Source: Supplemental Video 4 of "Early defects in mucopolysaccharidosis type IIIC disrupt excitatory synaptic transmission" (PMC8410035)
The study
The authors use Hgsnat-Geo mice, a model of MPSIIIC, a lysosomal storage disease caused by lack of the enzyme HGSNAT. They examine synapses and vesicle transport in hippocampal neurons from these mice, and test what supplying human HGSNAT with a virus does.

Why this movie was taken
It belongs to a pair (Videos 3 and 4) comparing MPSIIIC neurons with and without added HGSNAT. Primary hippocampal neurons from mouse embryos received a lentivirus for HGSNAT-GFP on day 3 in culture and one for Syn1-mCherry on day 5, and were filmed live on day 21 with a spinning disk confocal microscope. Red is synapsin 1-mCherry, marking synaptic vesicles and their precursors; GFP is not visible here. From the order in the text this is probably the HGSNAT-GFP-expressing neuron, but the caption does not say so. Single panel; one frame every 2 s for 10 min. No scale bar or clock is printed.

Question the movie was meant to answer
How do Syn1-mCherry vesicles behave in the processes of MPSIIIC neurons, and does expressing human HGSNAT make any difference?

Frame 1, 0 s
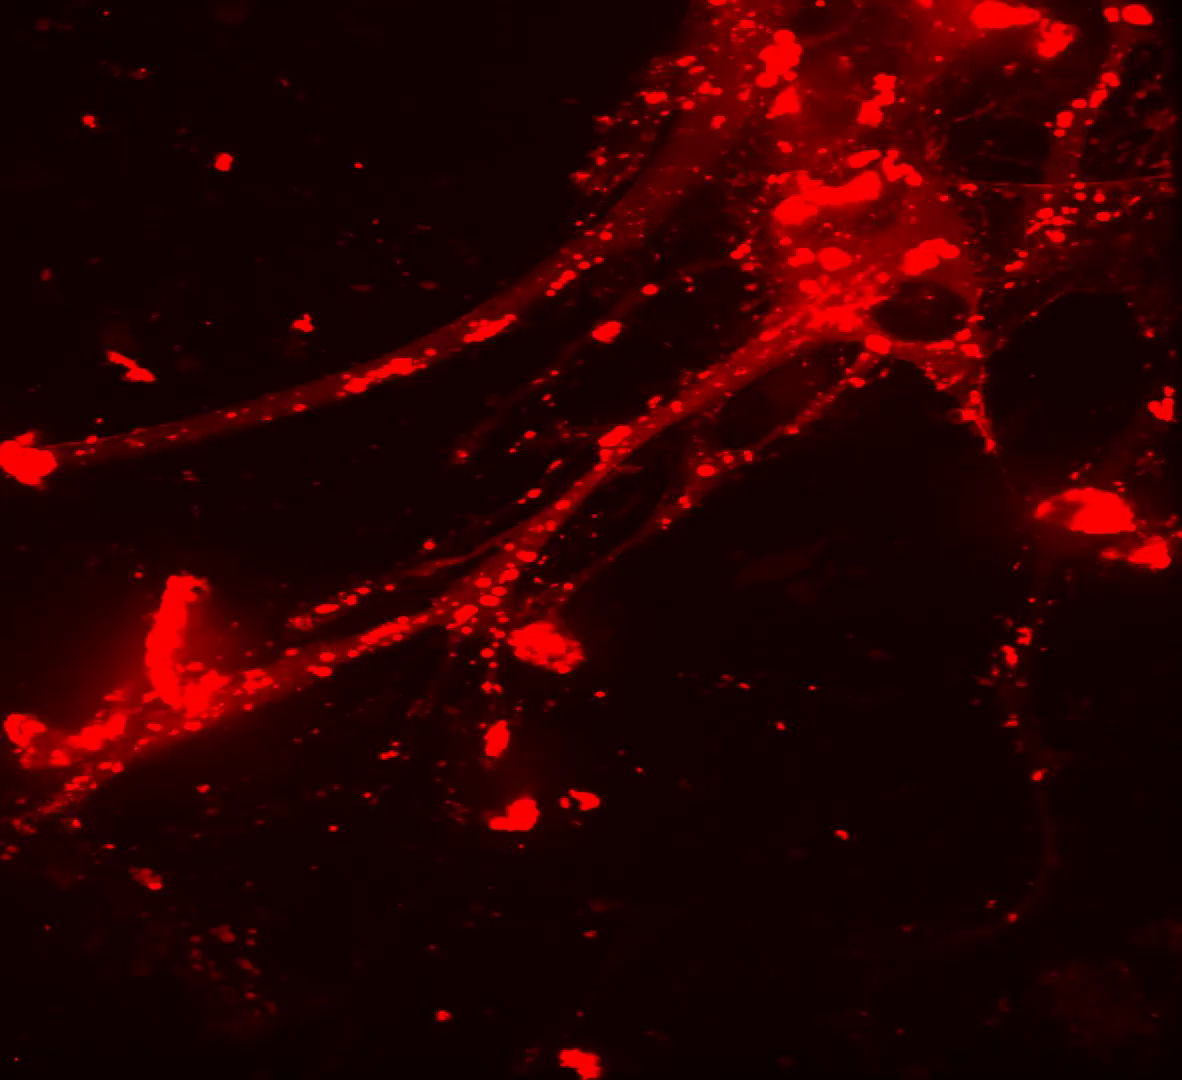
This is a hippocampal neuron after three weeks in culture, old enough to have formed synapses. Synapsin 1 is made in the cell body and binds the cytoplasmic face of synaptic vesicles, clustering them at presynaptic boutons. From other work, vesicle precursors travel along axonal microtubules on kinesin and dynein, while synapsin also moves as a soluble pool. HGSNAT, a lysosomal membrane enzyme, acetylates heparan sulfate so it can be degraded; without it, storage swells the lysosomes and could disturb this traffic. The movie will test whether Syn1-mCherry carriers move, pause or stay put, probably here with HGSNAT restored.

Syn1-mCherry fills the cell body and its thick, tapering processes with a diffuse haze, probably unbound synapsin. Many separate puncta line these processes and finer beaded branches, so synapsin-bearing material is spread well beyond the soma. Some puncta may be moving carriers, others stable boutons, including those of axons lying on what are probably dendrites; one frame cannot separate them. Much larger bright bodies in the soma and along the processes are too big to be single vesicles. They may be overexpressed synapsin, clustered or stored material, or, where isolated, remains of dead cells. Neither transport nor rescue can be judged yet.

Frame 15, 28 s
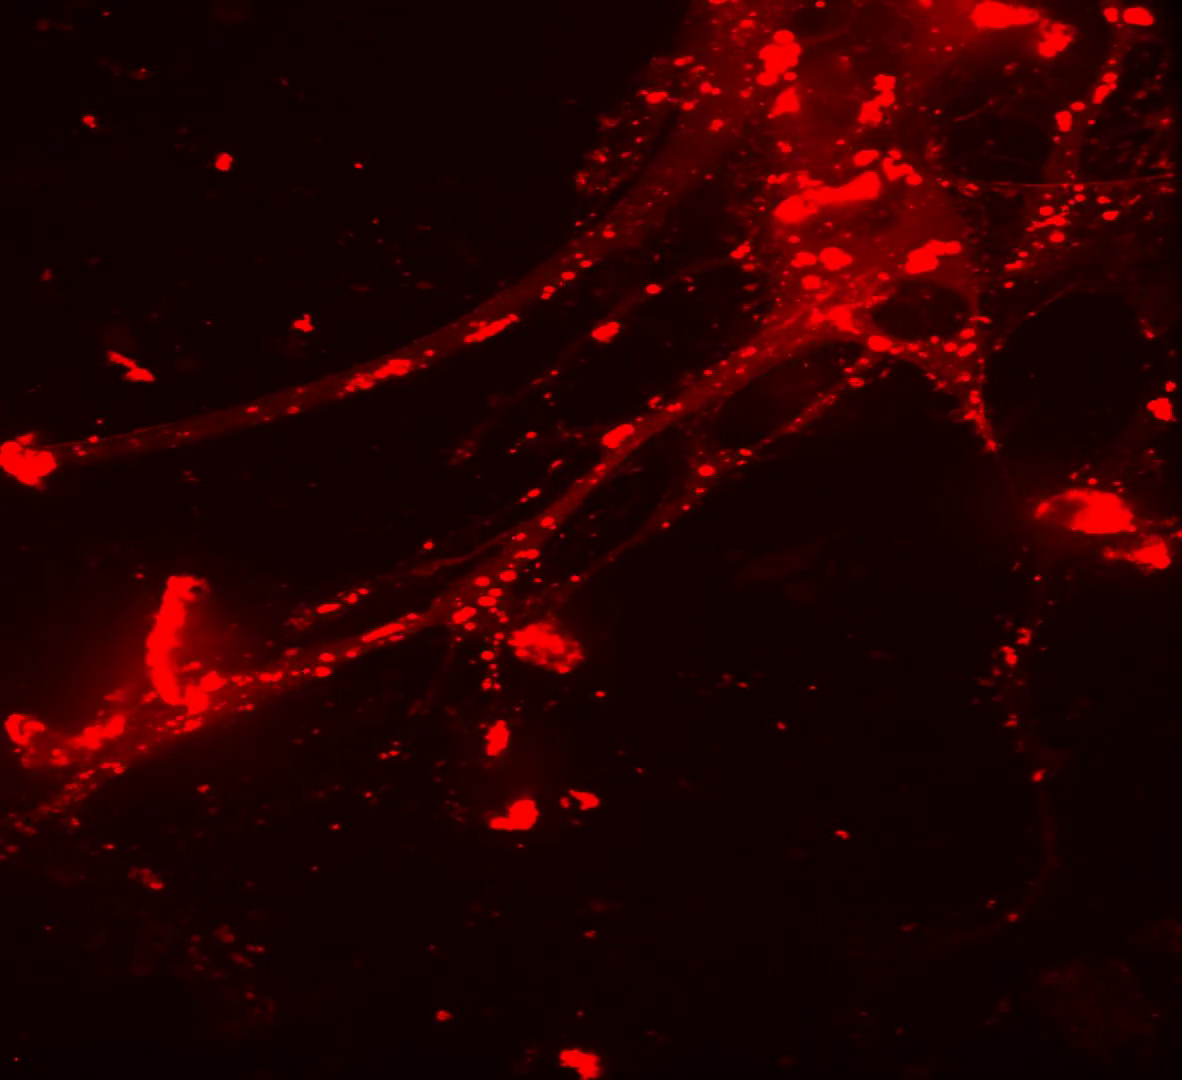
The neuron holds most of its synapsin-bearing material in place over these 28 s, while a small population of carriers shifts within the processes. The large bodies in the soma and along the processes keep their positions and shapes, as do many puncta on the finer branches. That fits stable boutons or accumulated synapsin better than cargo in transit, although a pause this short does not prove anchoring.

The small puncta inside the thick process leaving the soma behave differently: their spacing changes from moment to moment, and the group near its branch point is partly rearranged. Short motor-driven runs with pauses could do this, as could local diffusion. One isolated punctum can be followed from frame to frame. Beyond the large isolated bright body next to the soma, it creeps toward that body by about three times its own width, in a single line with pauses. It is probably a vesicle carrier on a fine axon, moving under a motor. No coordinated flow is evident.

The haze and some faint puncta also dim, probably from bleaching, so their loss is not evidence of departure. An HGSNAT effect cannot be judged from this neuron alone.

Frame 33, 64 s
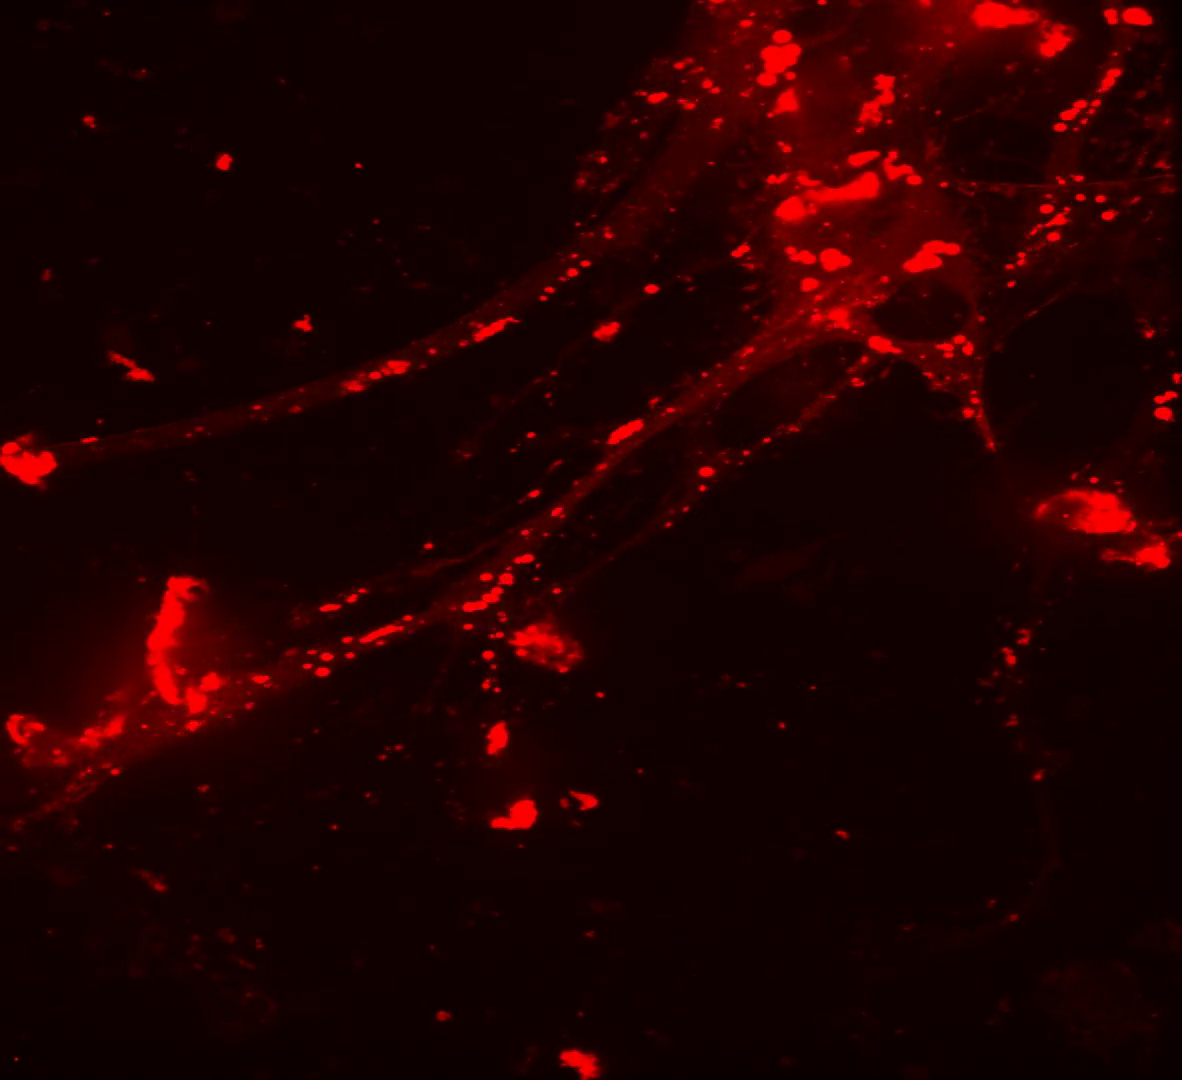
The neuron now shows directed transport as well as local rearrangement. The punctum creeping toward the isolated bright body speeds up after about 40 s, and by 50 s it has reached that body and lies over it. In the long upper process, another punctum travels toward the soma from about 30 s onward, slowly at first and then in longer steps. Steady travel along a process, with changes of pace, fits microtubule motors better than diffusion.

Elsewhere material shifts only a little. In the thick process below the soma, a compact body lengthens along the process axis, mostly by 40 s, extending toward the soma where smaller puncta lay beside it, and then stays elongated. Several carriers crowding together could do this, as could one deformable compartment being pulled along microtubules; the label cannot separate these or show fusion. Puncta at the branch point further out regroup. In the process on the far side of the soma, a blocky accumulation begins to show separate puncta, although falling saturation alone could reveal them.

The runs go along separate processes and no net flow in one direction emerges. The haze dims further, so faint puncta that vanish need not have moved.

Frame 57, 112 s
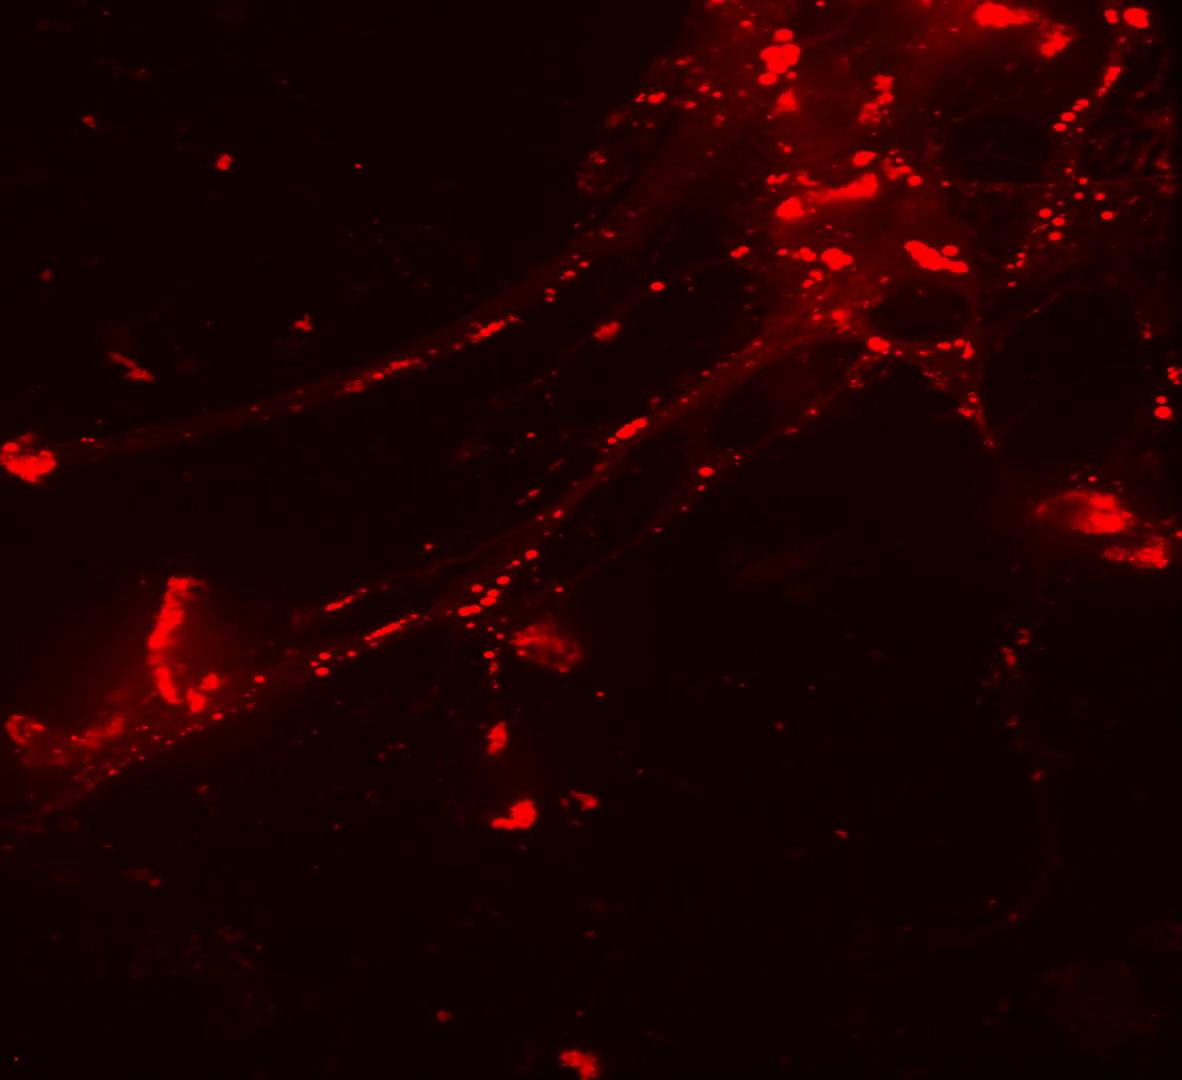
Individual carriers travel in both directions during this interval, while the soma remodels one of its large synapsin-bearing bodies in place. The punctum moving toward the soma in the long upper process nears it by 72 s, then apparently reverses and runs back outward by 84 s, much faster than it came. In the thinner process beside the thick lower one, another punctum travels steadily toward the soma until about 100 s and then halts. Along the strip below the gap, a small body leaves the far-corner group near 98 s and is about halfway to its neighbour by 112 s. Runs with stops and a reversal fit cargo carried by both kinesin and dynein.

Beside the gap at the soma's lower edge, an elongated body becomes compact by 72 s, shows several rounded lobes by 88 s, and is stretched along a different axis by 112 s. So not all the somatic bodies are still. This is probably a cluster of compartments turning and shuffling under opposing motor pulls or cytoskeletal jostling. Because mCherry stays fluorescent in lysosomes (PMC3931630), such bodies could include lysosomes or autophagic organelles that took in synapsin, but this label cannot distinguish those from synapsin condensates.

From about 72 s a small punctum lies apart at the outer end of the elongated body in the lower process, which favours crowded carriers over a single stretched compartment.

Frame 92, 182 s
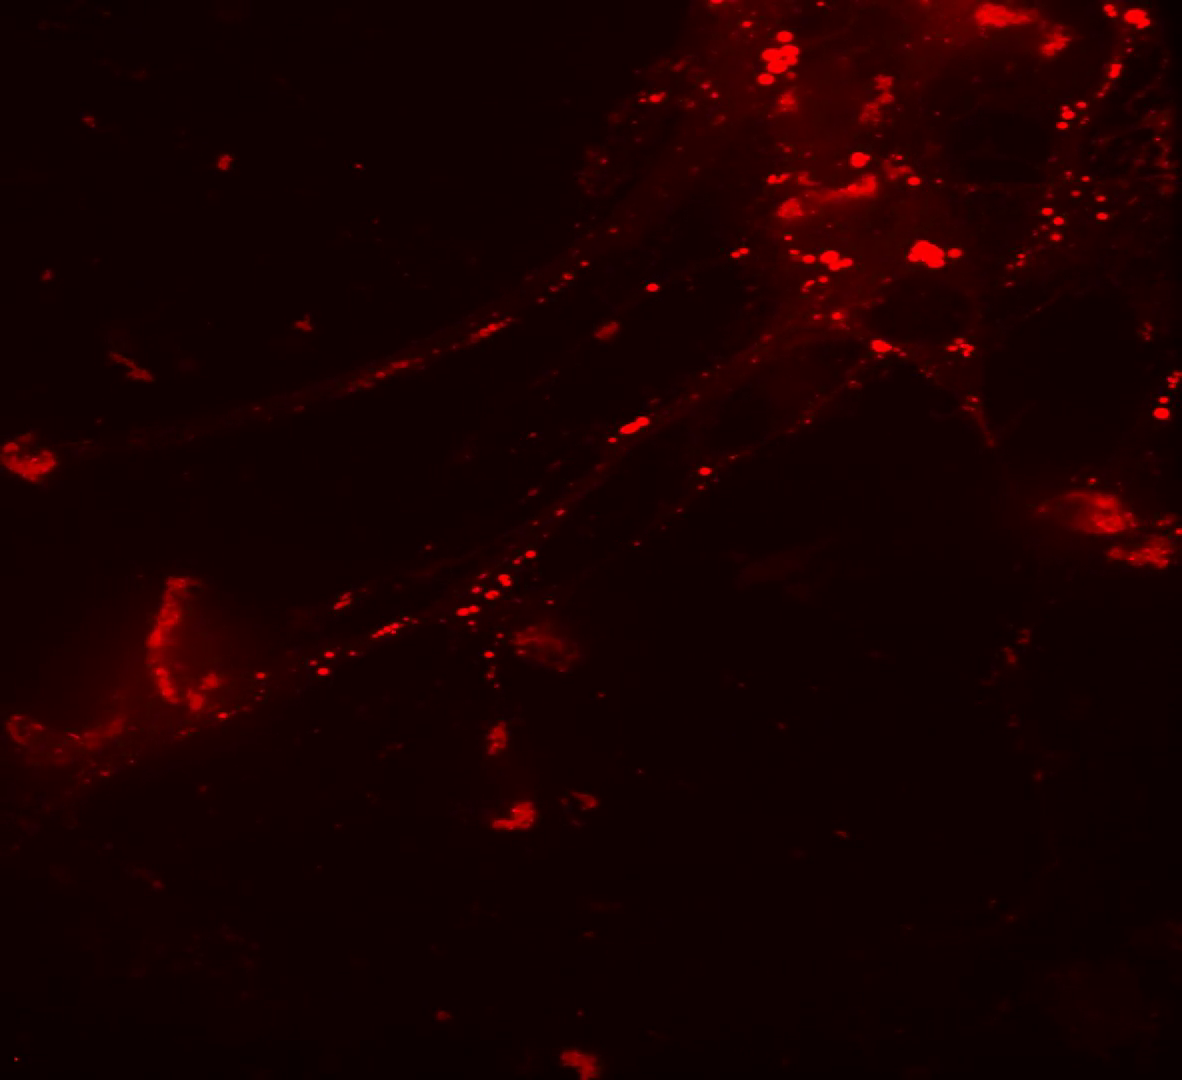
The soma gathers the large synapsin-bearing body above its lower gap into a tight cluster. Stretched at 112 s, the body is a bunch of rounded lobes by 124 s and compact by about 158 s, with one lobe still distinct beside it at 182 s. This reverses the earlier stretching with little net travel, as expected if linked compartments are pulled back and forth by motors or jostled by the cytoskeleton. Liquid-like synapsin condensates, known from other work (PMC7801664), would tend to merge on contact, so the persisting lobes weakly favour clustered organelles, though blur and saturation limit this.

Along the strip below the gap, puncta that formed a loose row draw together at its far corner. The process on the far side of the soma also regroups its beads locally, while the elongated body nearer the branch point barely moves. Transport is shorter-range than in the previous two minutes: in the thinner process below the soma a punctum steps outward between about 116 and 120 s and then stalls, and the punctum that had been heading toward the soma there stays parked. Dimming hides more faint puncta, especially in the distal process, so small fast carriers may be missed.

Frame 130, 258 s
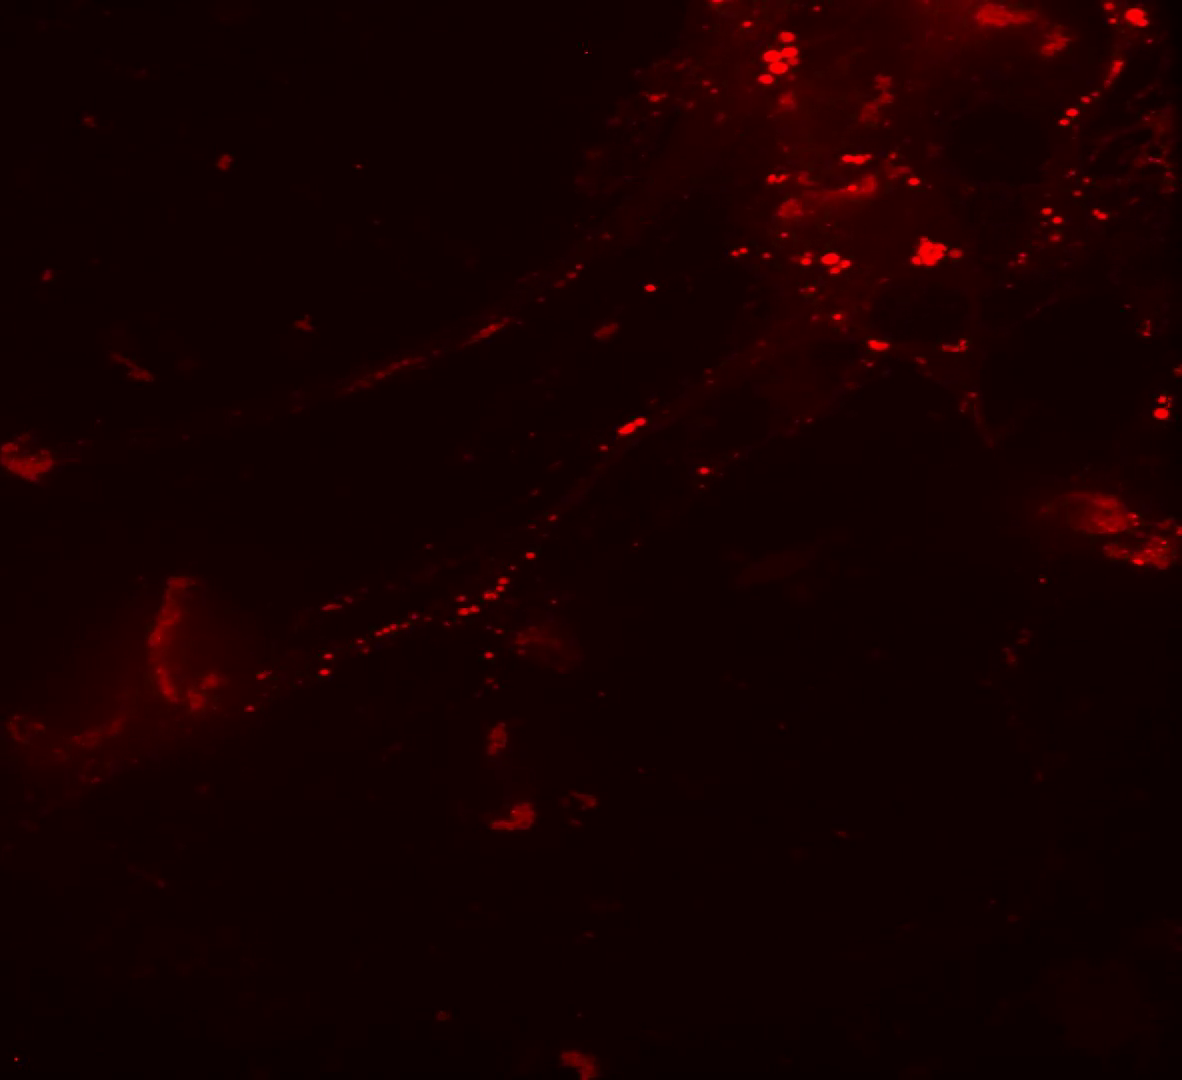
A synapsin-bearing carrier makes a long directed run along a fine process, probably an axon, past the isolated bright body. The punctum sits parked against that body until about 222 s, sets off, crosses it by 236 s and emerges on the other side, and by 258 s has covered more than the body's whole length. It slows after about 250 s. An abrupt start from rest, a single course and a persistent direction identify motor-driven transport. The axon's owner and polarity are unknown, so the run cannot be called outward or backward.

The soma meanwhile keeps its large synapsin-bearing bodies in place while their lobes shift around one another. The cluster above the lower gap was compact at 182 s, becomes blocky by about 220 s, and shows distinct rounded lobes again at 258 s, so the compaction was not fusion. Lobes that stay separate after close contact still favour grouped organelles over liquid condensates, though dimming also reduces saturation and makes lobes easier to see. A rounded body higher in the soma opens into a short row by about 220 s and stays that way.

At the far corner of the strip below the gap, the puncta that had drawn together spread out along the strip after about 240 s. Puncta at the branch point regroup, but the elongated body nearer the soma hardly moves.

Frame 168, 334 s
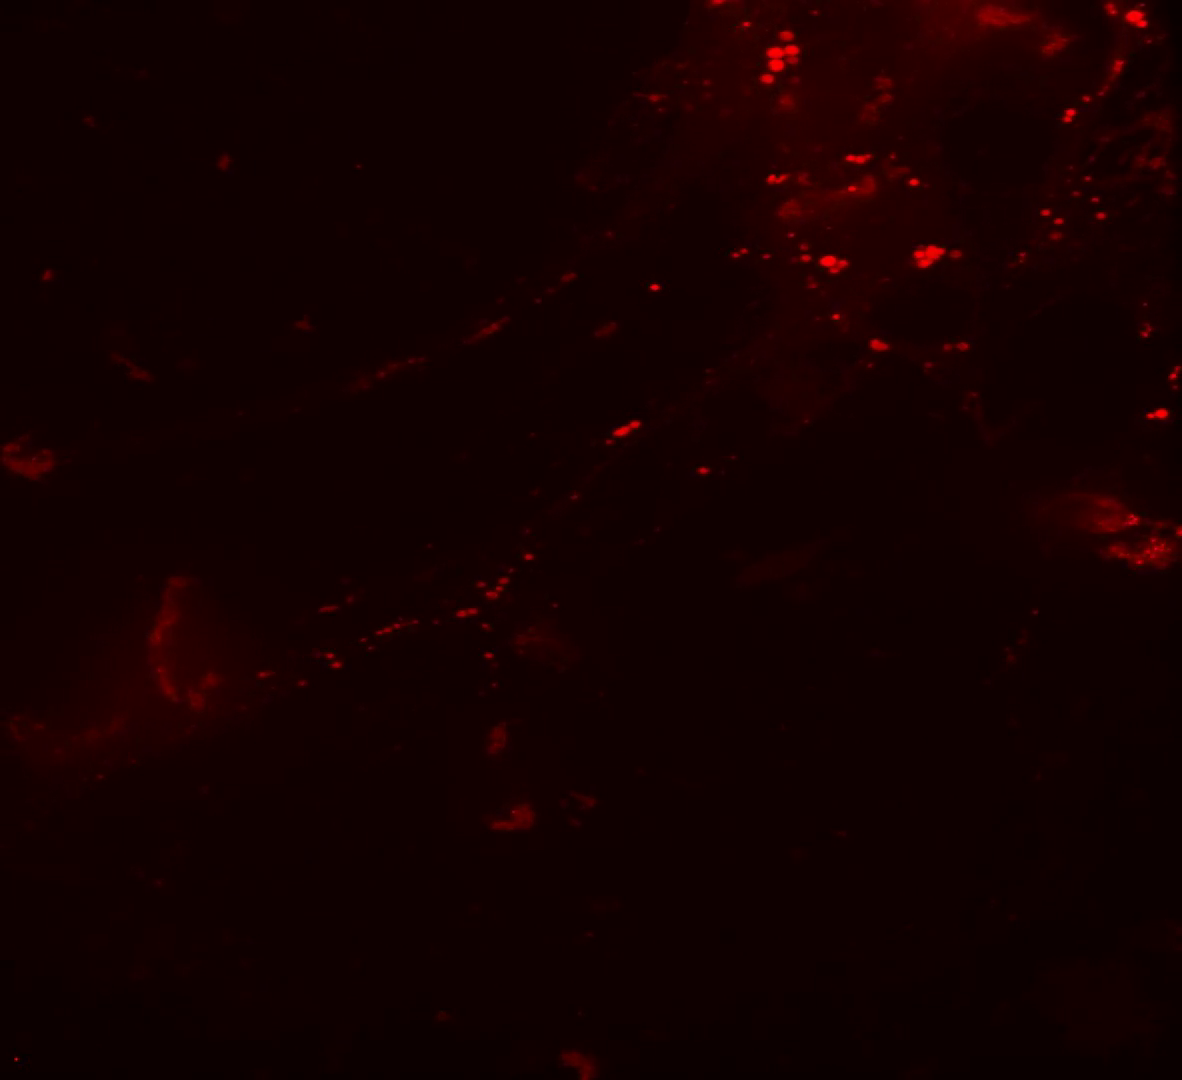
Two synapsin-bearing carriers now move by runs and pauses. On the fine process past the isolated bright body, the carrier slows and stops at about 276 s, waits for some 45 s, then sets off again in the same direction and is still advancing at 334 s. Beyond the branch point, a punctum near the distal hazy body moves along the process toward the branch point until about 304 s, then slips back slightly by 324 s and stalls. A neighbour ends up shifted the same way as the run. Persistent movement, a pause and resumed movement in the same direction fit motor-driven transport better than free diffusion. If the process beyond the branch point is an axon of the main neuron, that run is retrograde, but its identity and microtubule polarity are unknown.

The soma's large cluster above the lower gap compacts, then shows lobes along a new axis by 334 s, again without net travel. The elongated body in the lower process barely shifts, and most puncta hold position. Moving carriers remain a minority, and nothing yet attributes their motion to HGSNAT.

